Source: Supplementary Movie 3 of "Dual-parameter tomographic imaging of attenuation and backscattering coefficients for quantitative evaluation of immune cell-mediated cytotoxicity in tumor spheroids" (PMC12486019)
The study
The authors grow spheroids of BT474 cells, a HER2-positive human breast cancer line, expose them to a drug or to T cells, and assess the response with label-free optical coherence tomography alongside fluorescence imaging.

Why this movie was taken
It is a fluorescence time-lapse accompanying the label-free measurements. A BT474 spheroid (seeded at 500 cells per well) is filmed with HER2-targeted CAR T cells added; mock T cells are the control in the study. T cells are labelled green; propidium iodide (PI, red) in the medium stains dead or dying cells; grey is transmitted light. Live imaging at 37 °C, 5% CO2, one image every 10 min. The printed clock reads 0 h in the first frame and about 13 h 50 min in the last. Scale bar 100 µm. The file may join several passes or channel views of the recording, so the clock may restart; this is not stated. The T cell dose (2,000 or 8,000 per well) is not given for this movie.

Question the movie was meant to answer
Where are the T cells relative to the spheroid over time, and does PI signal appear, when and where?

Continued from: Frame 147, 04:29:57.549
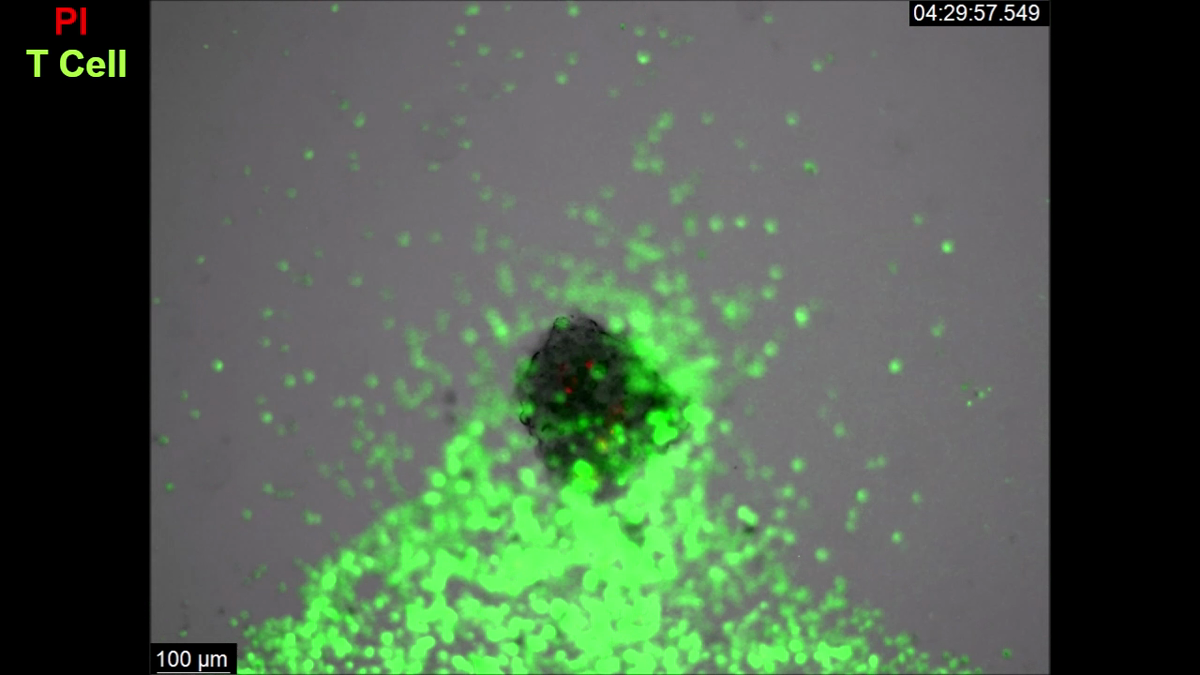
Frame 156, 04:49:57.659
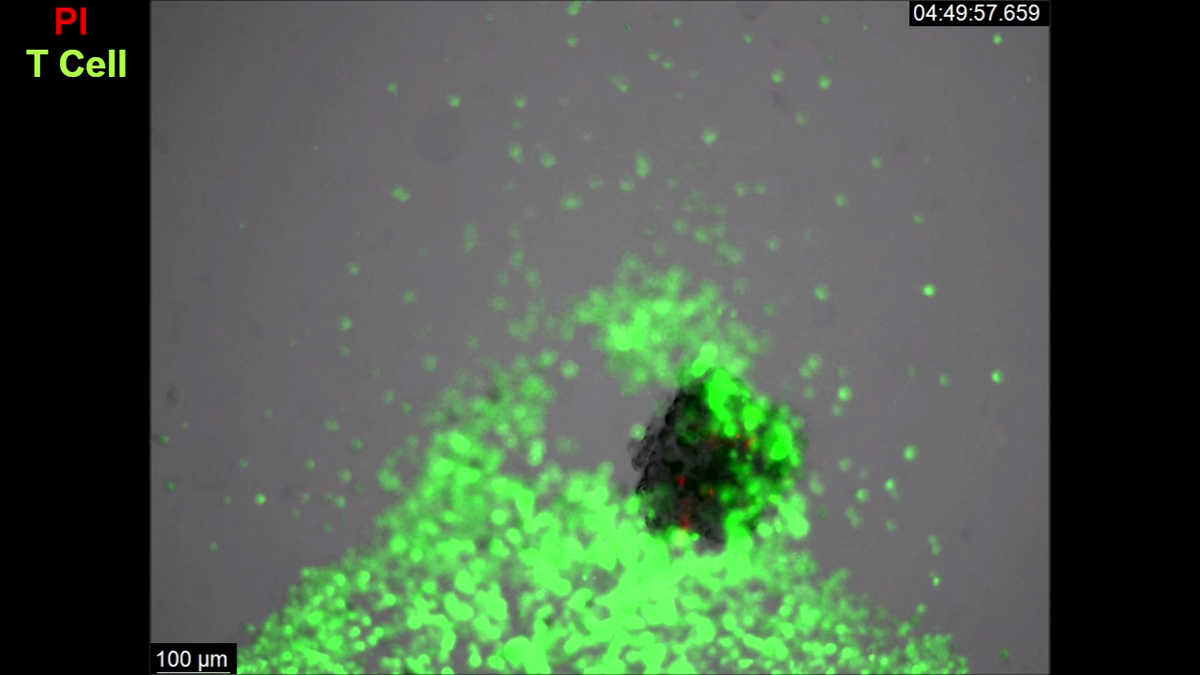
The tumour breaks away from much of the surrounding T cell crowd, a natural test of which CAR T cells are firmly attached. It shifts about 50-60 µm in ten minutes, then twice as far in the next ten, turning so that the T cell-rich flank swings upward. The clumps on that flank travel and turn with it, as expected of adhesive CAR-HER2 and integrin contacts. The loose overhead arc instead stays behind as a compact clump, and a nearly cell-free gap opens where the tumour sat. Many neighbouring T cells were therefore only crowded alongside, so earlier proximity overstated true engagement. Fluid movement or uneven pushing by the crowd may drive the shift.

PI patterns turn with the spheroid: the upper specks swing to the lower side, and the older patch moves up beside the bound cluster. By the end PI looks modestly more extensive at both sites, compatible with slowly growing local death, though the new orientation may simply expose more of it. The margin is knobbly with rounded cells, but the tumour remains compact.

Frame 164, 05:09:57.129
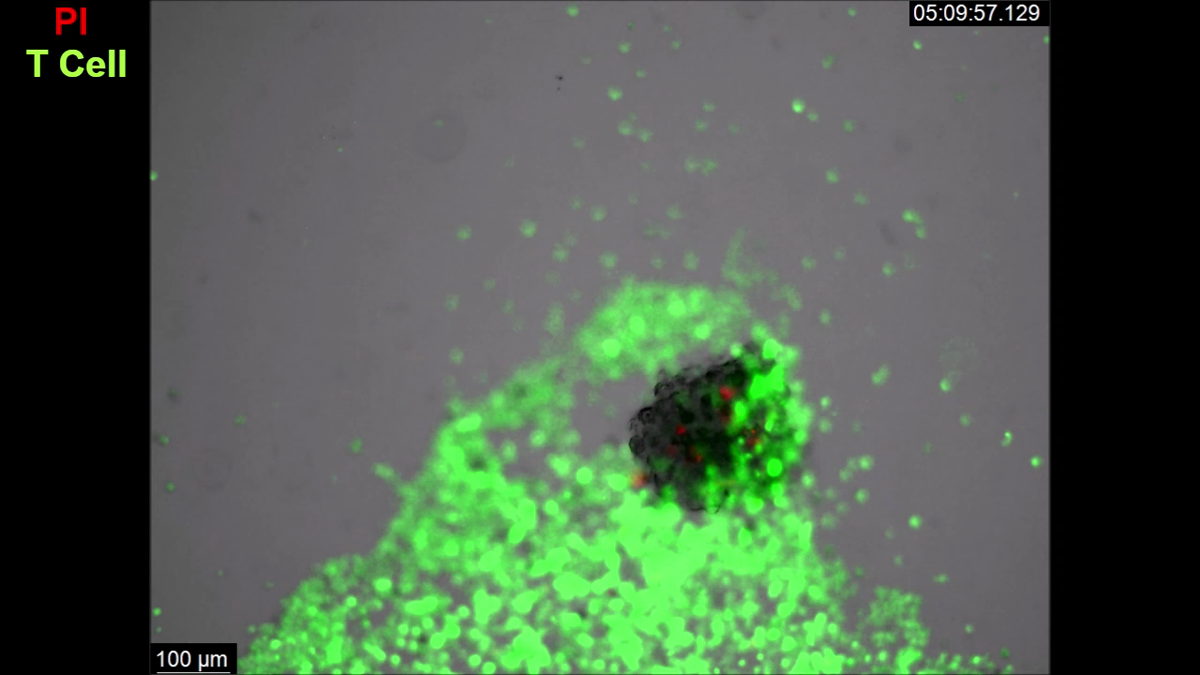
The tumour now shows its clearest sign of fresh, local death beside bound CAR T cells. In the last ten minutes, a distinct PI spot brightens at the inner edge of the main cluster, where signal had been faint. The spheroid hardly turns during that step, so newly exposed older death is less likely than membrane failure, though a slight tilt remains possible. Its place and timing are compatible with perforin and granzyme killing after hours of contact. However, the study's mock T cell film also shows sparse PI sites by this hour, so such spots alone do not demonstrate CAR killing, and PI cannot show whether the cell is tumour or T cell. PI also strengthens at the crowd-facing corner, where it partly overlaps T cell signal.

Before this, the spheroid moves about 30 µm and turns by roughly a tenth of a turn. The bound cluster and older PI sites turn with it, again indicating adhesion. Outside, the overhead T cells pack together and join the side crowd, narrowing the gap. The gap-facing margin remains nearly bare, and the knobbly tumour is still compact, so death remains sparse.

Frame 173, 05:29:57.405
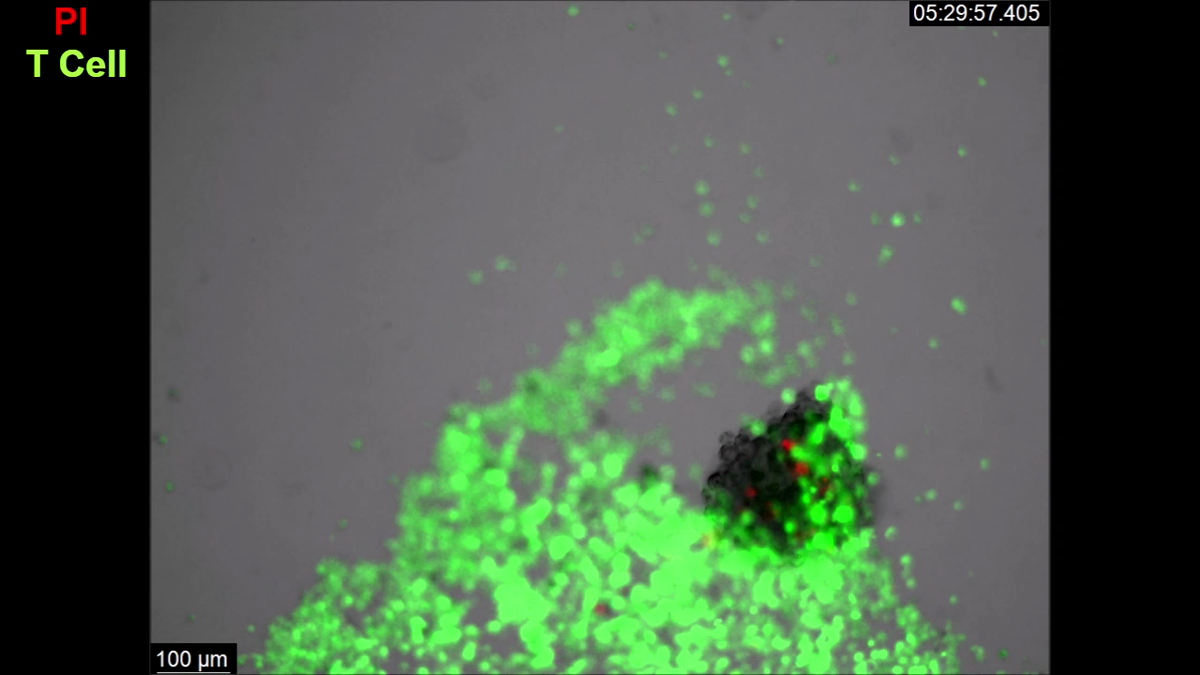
Local membrane failure beside the bound CAR T cells is growing by single sites. A second PI spot strengthens directly below the one that brightened earlier. It overlaps T cell signal after ten minutes, then stands out clearly as the attached cluster separates into rounder clumps. Neighbouring sites turning positive in succession fit a small focus of killing, possibly by the same T cells, though slight tilt could have uncovered the second. The other PI sites on the tumour largely persist.

PI also marks a spot deep in the T cell crowd, well away from the tumour and nearly stationary. It could be a dying T cell or a shed tumour cell, a reminder that not all PI here means tumour killing.

The spheroid drifts about 30 µm, then roughly 90 µm, with little rotation. Its attached T cells travel along, while the overhead arc stays behind and narrows into a band, reopening the gap. The gap-facing margin remains sparse and the tumour compact.

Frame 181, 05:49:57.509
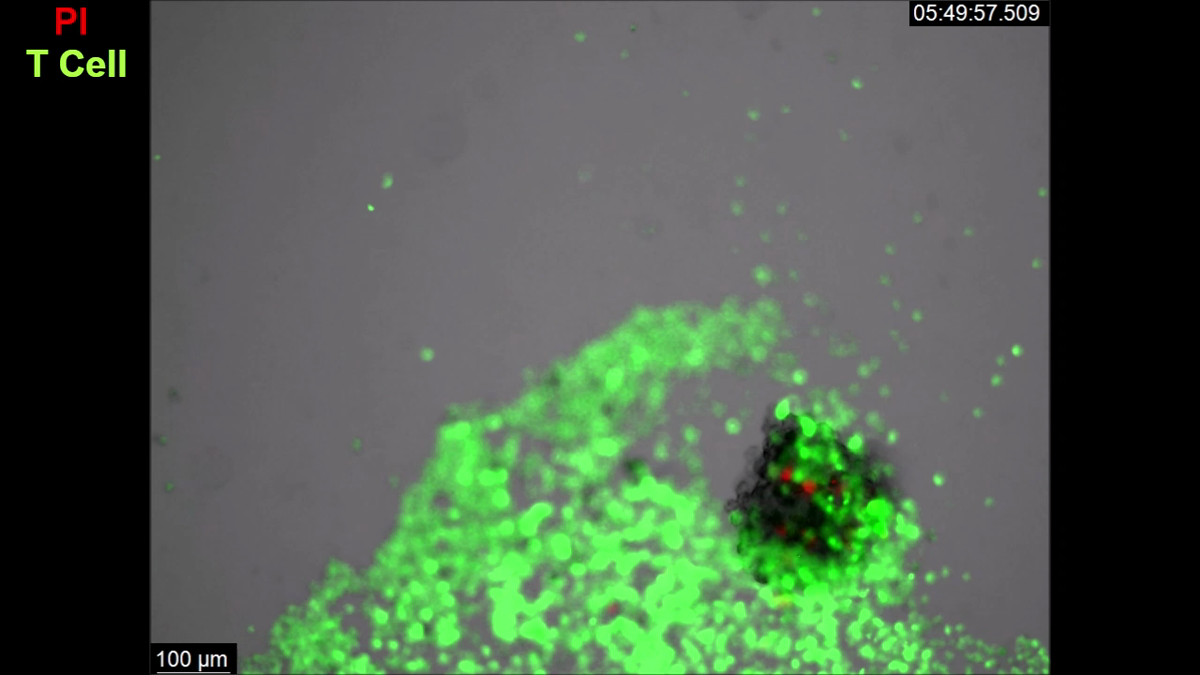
Local membrane failure in the tumour holds steady rather than spreading. The two neighbouring PI spots beside the bound CAR T cells persist and keep their spacing as the spheroid turns by almost a tenth of a turn, mostly in the first ten minutes. This strengthens the reading of them as two real dead cells rather than a passing focus effect. The PI patch at the crowd-facing corner swings beneath the tumour along with the other sites, so it is attached to the spheroid, whereas the PI spot deep in the crowd barely moves.

T cells at the tumour's tip and along the cluster also turn with it, again supporting adhesion. Tiny T cell-labelled specks now stand out beside a faint PI site; they could be T cell fragments or small cells coming into focus. The overhead arc drifts tens of micrometres toward the tumour, but the gap-facing margin stays largely bare. Without clear new PI, killing remains slow or undetected under abundant contact.

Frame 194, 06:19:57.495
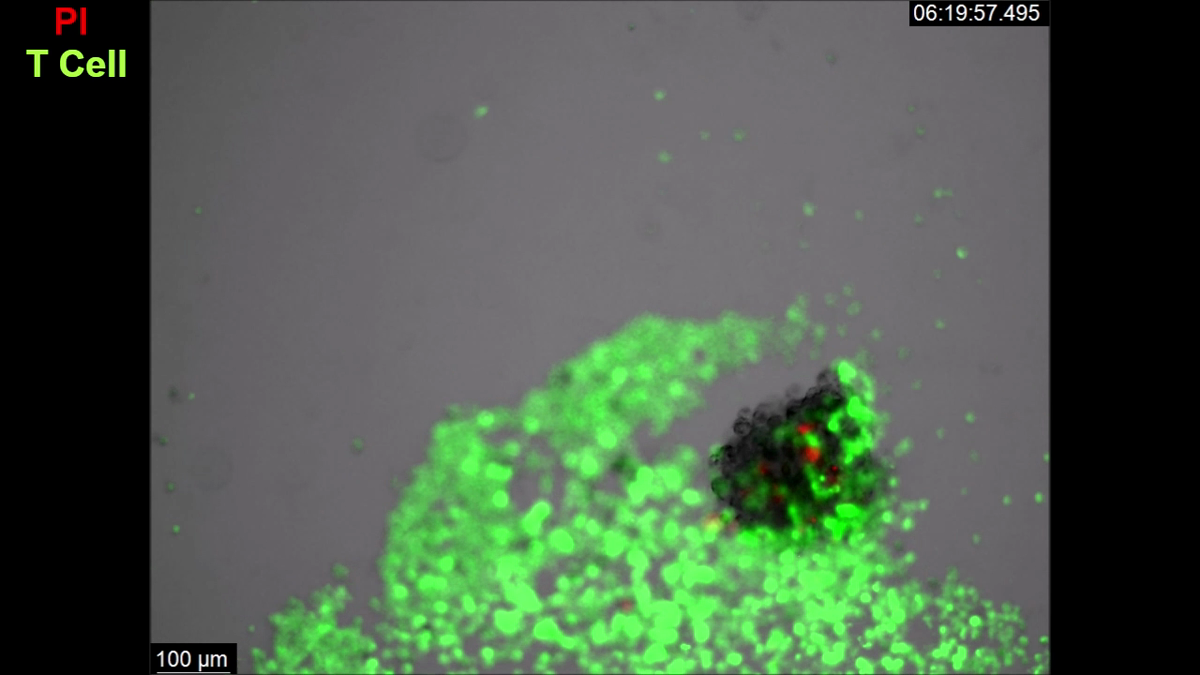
The tumour keeps its bound CAR T cells and its small set of dead cells through another turn, with little sign that killing is spreading. It barely changes in the first ten minutes. In the next ten it turns by roughly a tenth of a turn and shifts about 50-60 µm toward the overhead arc, then settles. The flank clusters and PI sites turn with it. One mixed PI and T cell site swings from beneath the tumour to its crowd-facing corner, supporting attachment there. Many T cells that overlapped the lower margin are left behind, so they were probably crowded against the tumour rather than bound.

The lower of the paired PI spots looks slightly larger, and a faint signal appears beside the corner site; either could be slow local death or changed tilt. The T cell specks persist beside the same PI site and end as a curved streak, possibly a deformed T cell or fragments. Rounded cells now stand out along the nearly bare gap-facing margin, but they remain joined to a compact tumour, so this does not demonstrate breakup.

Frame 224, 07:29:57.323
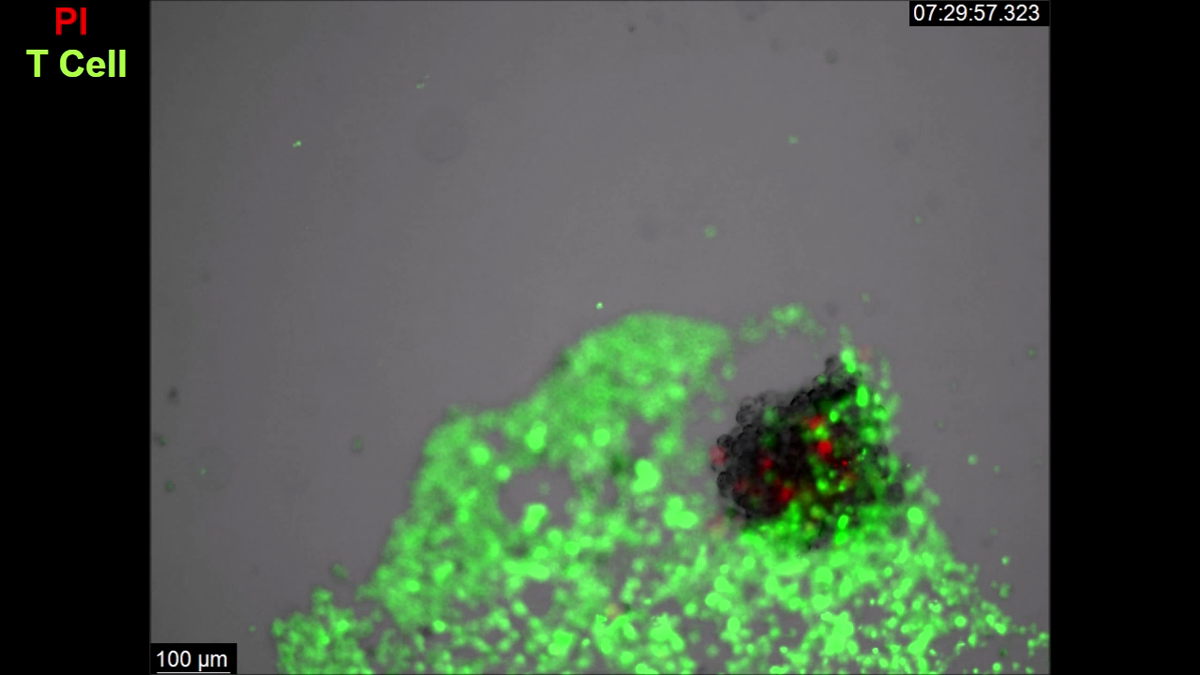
The tumour is loosening while membrane failure spreads to new sites, still cell by cell. It barely turns or shifts, yet it widens from about 240 to 260 µm, and features inside it move apart by a similar 8-9%. This is real expansion rather than T cells crowding its edge, though flattening could contribute. More rounded cells bulge along its gap-facing margin, as expected if cell-cell adhesion weakens before most membranes fail. Sublethal injury is possible, since T cell hits can damage solid tumour cells without killing them at once (PMC8410835), but nothing here reports it.

Within ten minutes PI appears at the tip, overlapping a bound T cell and then standing just outside it, which could be a killed target or a dying T cell. By 06:39 PI also marks a rounded cell on the sparsely occupied crowd-facing margin, and a spot in the lower half brightens. The paired older spots persist, so new death is likelier than newly exposed old death. The margin cell has no obvious T cell partner; a T cell may have struck and left, or it may have died independently. By the end its signal and the tip's are fainter and lie just outside the outline, perhaps as loosening or defocused dead cells.

The bound CAR T clusters break into smaller, rounder units, through rearrangement or partial detachment. The overhead arc compacts and its link toward the tip thins. Most of the tumour still shows little PI.

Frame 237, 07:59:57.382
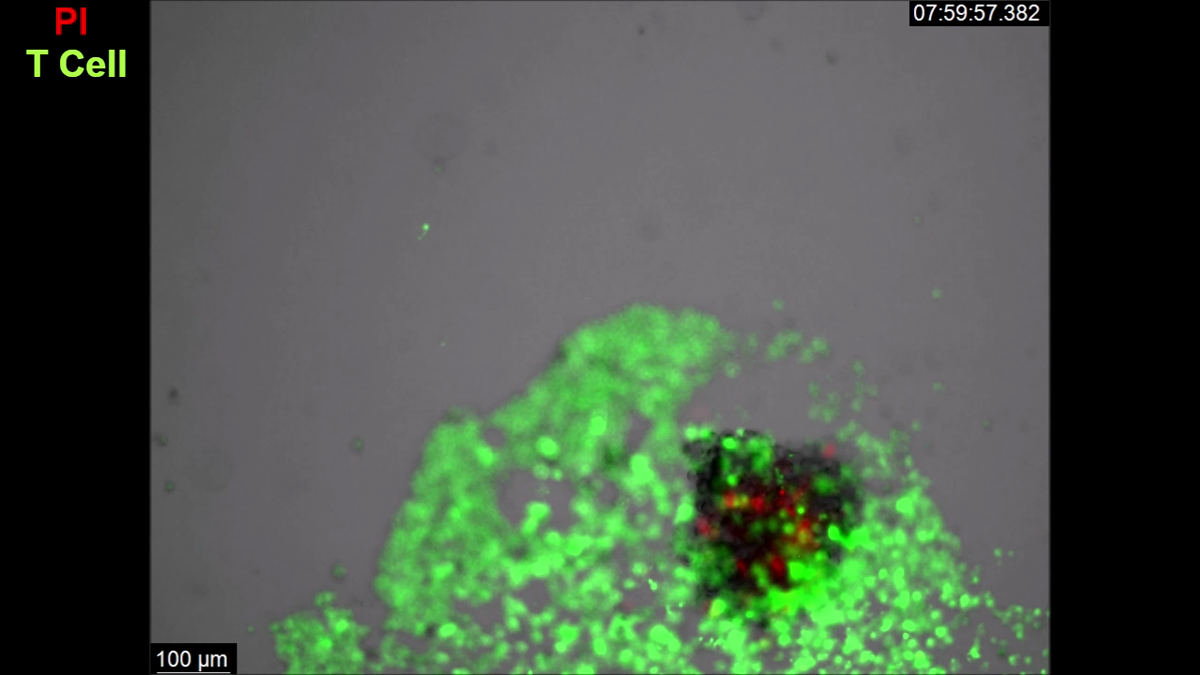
The tumour rolls in place, carrying its bound CAR T cells and dead cells with it, and this brings its long-bare side against the T cell crowd. It first shifts slightly, then turns by roughly an eighth of a turn within ten minutes, and finally moves deeper into the crowd with little further rotation. The T cell-bearing tip swings to the opposite upper corner, and the paired PI sites turn from stacked to side by side, so both remain attached. The bare margin now faces cells it had largely escaped, which probably adds fresh HER2-bearing targets, though contact alone does not show engagement. Faint T cells beyond the former flank stay behind, consistent with weak or absent attachment.

PI looks more extensive after the turn, with a brighter lower spot, a new edge spot and more overlap with T cell signal. Continuing local death is plausible, but one corner has blurred, indicating tilt, so some older death was probably just exposed. The PI sites then largely persist over the last ten minutes, and the tumour still holds together.

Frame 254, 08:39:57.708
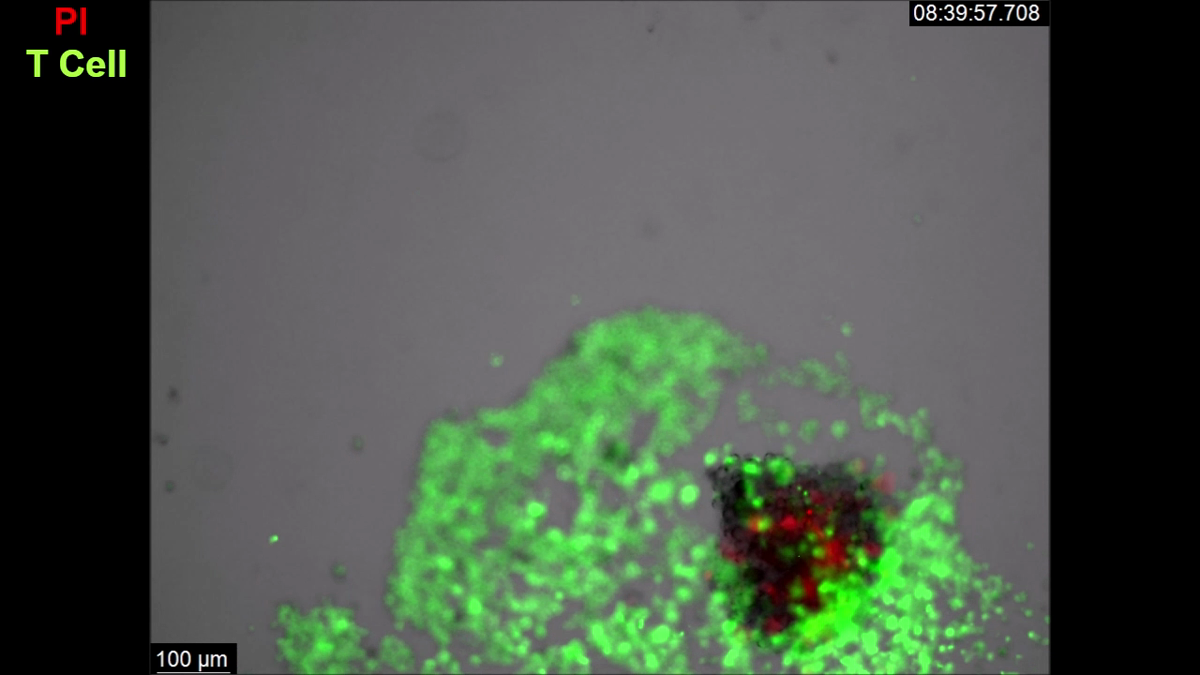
Membrane failure in the tumour is now widening from scattered spots into a patch across its middle. PI spots there become stronger and more numerous by 08:19, with a dim PI haze between them that persists through 08:39. The spheroid hardly turns, so continuing death now explains this better than rotation does. The haze is probably out-of-focus PI from dead cells at other depths, though slight tilt could add to it. PI still cannot show whether T cells have entered the tumour or how many of the dead cells are T cells.

The tumour shifts about 40 µm in the first ten minutes, then creeps downward, keeping its tip-bound T cells. It presses against the crowd on one flank and opens space on the other, leaving much of that margin exposed again: the new contact there was largely crowding. A PI site with some T cell signal beside the upper corner brightens, then spreads and dims, perhaps a loosening dead cell. T cells string into a sparse chain across the gap, while rounded tumour cells still outline a compact core.

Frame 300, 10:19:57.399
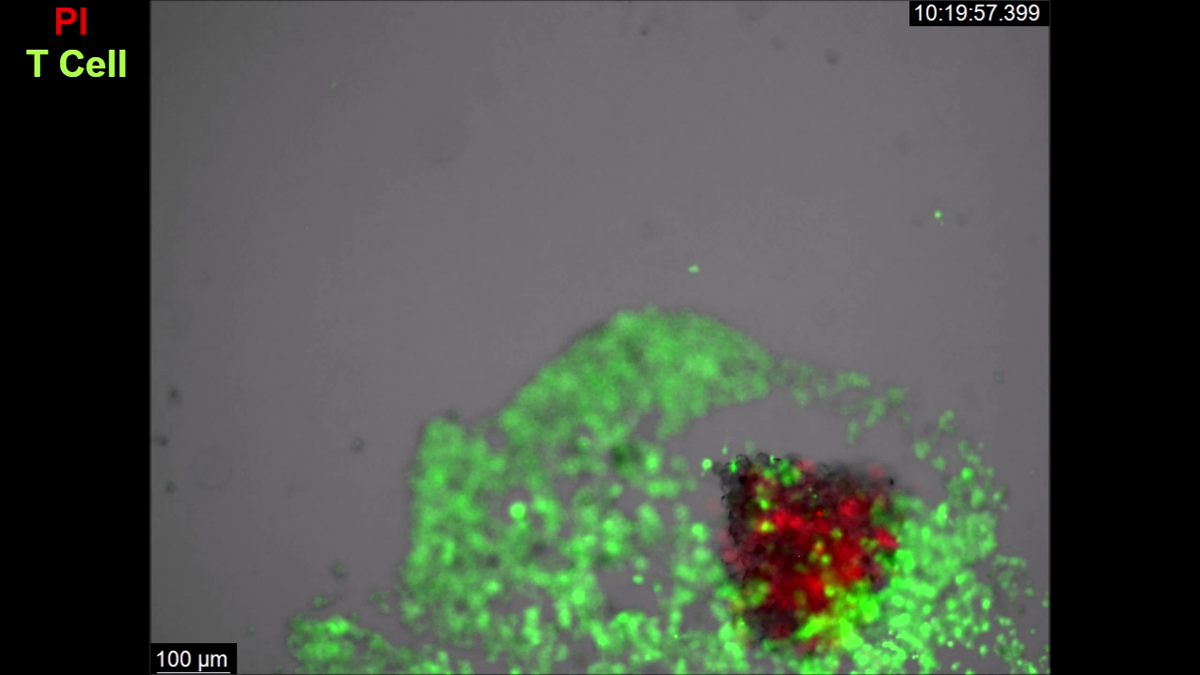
Membrane failure is now spreading through much of the tumour. PI rises slowly for the first half hour, then roughly twice as fast from about 09:20 as separate spots strengthen and the gaps between them fill, until by 10:19 it covers most of the middle and lower spheroid. The tumour barely turns or shifts and its bound T cells keep their places, so newly exposed old death cannot explain this rise. It strengthens the earlier reading of the dim haze as real death.

The delayed, accelerating course fits many cells, hit hours apart, reaching late-stage permeability together. In other solid tumour models, several sublethal T cell hits add up before a target dies (PMC8410835), which would also produce a delay, and serial killing could contribute. Soluble factors or damage to neighbours could add to it, and earlier dead cells may simply be taking up more PI.

The tip-side margin still holds T cells but shows little PI, so contact does not predict death cell by cell. Outside, T cells leave the gap and the overhead arc smooths into a compact sheet, still largely unattached. The tumour widens only slightly and keeps its shape, so this surge in membrane failure comes without sudden breakup.

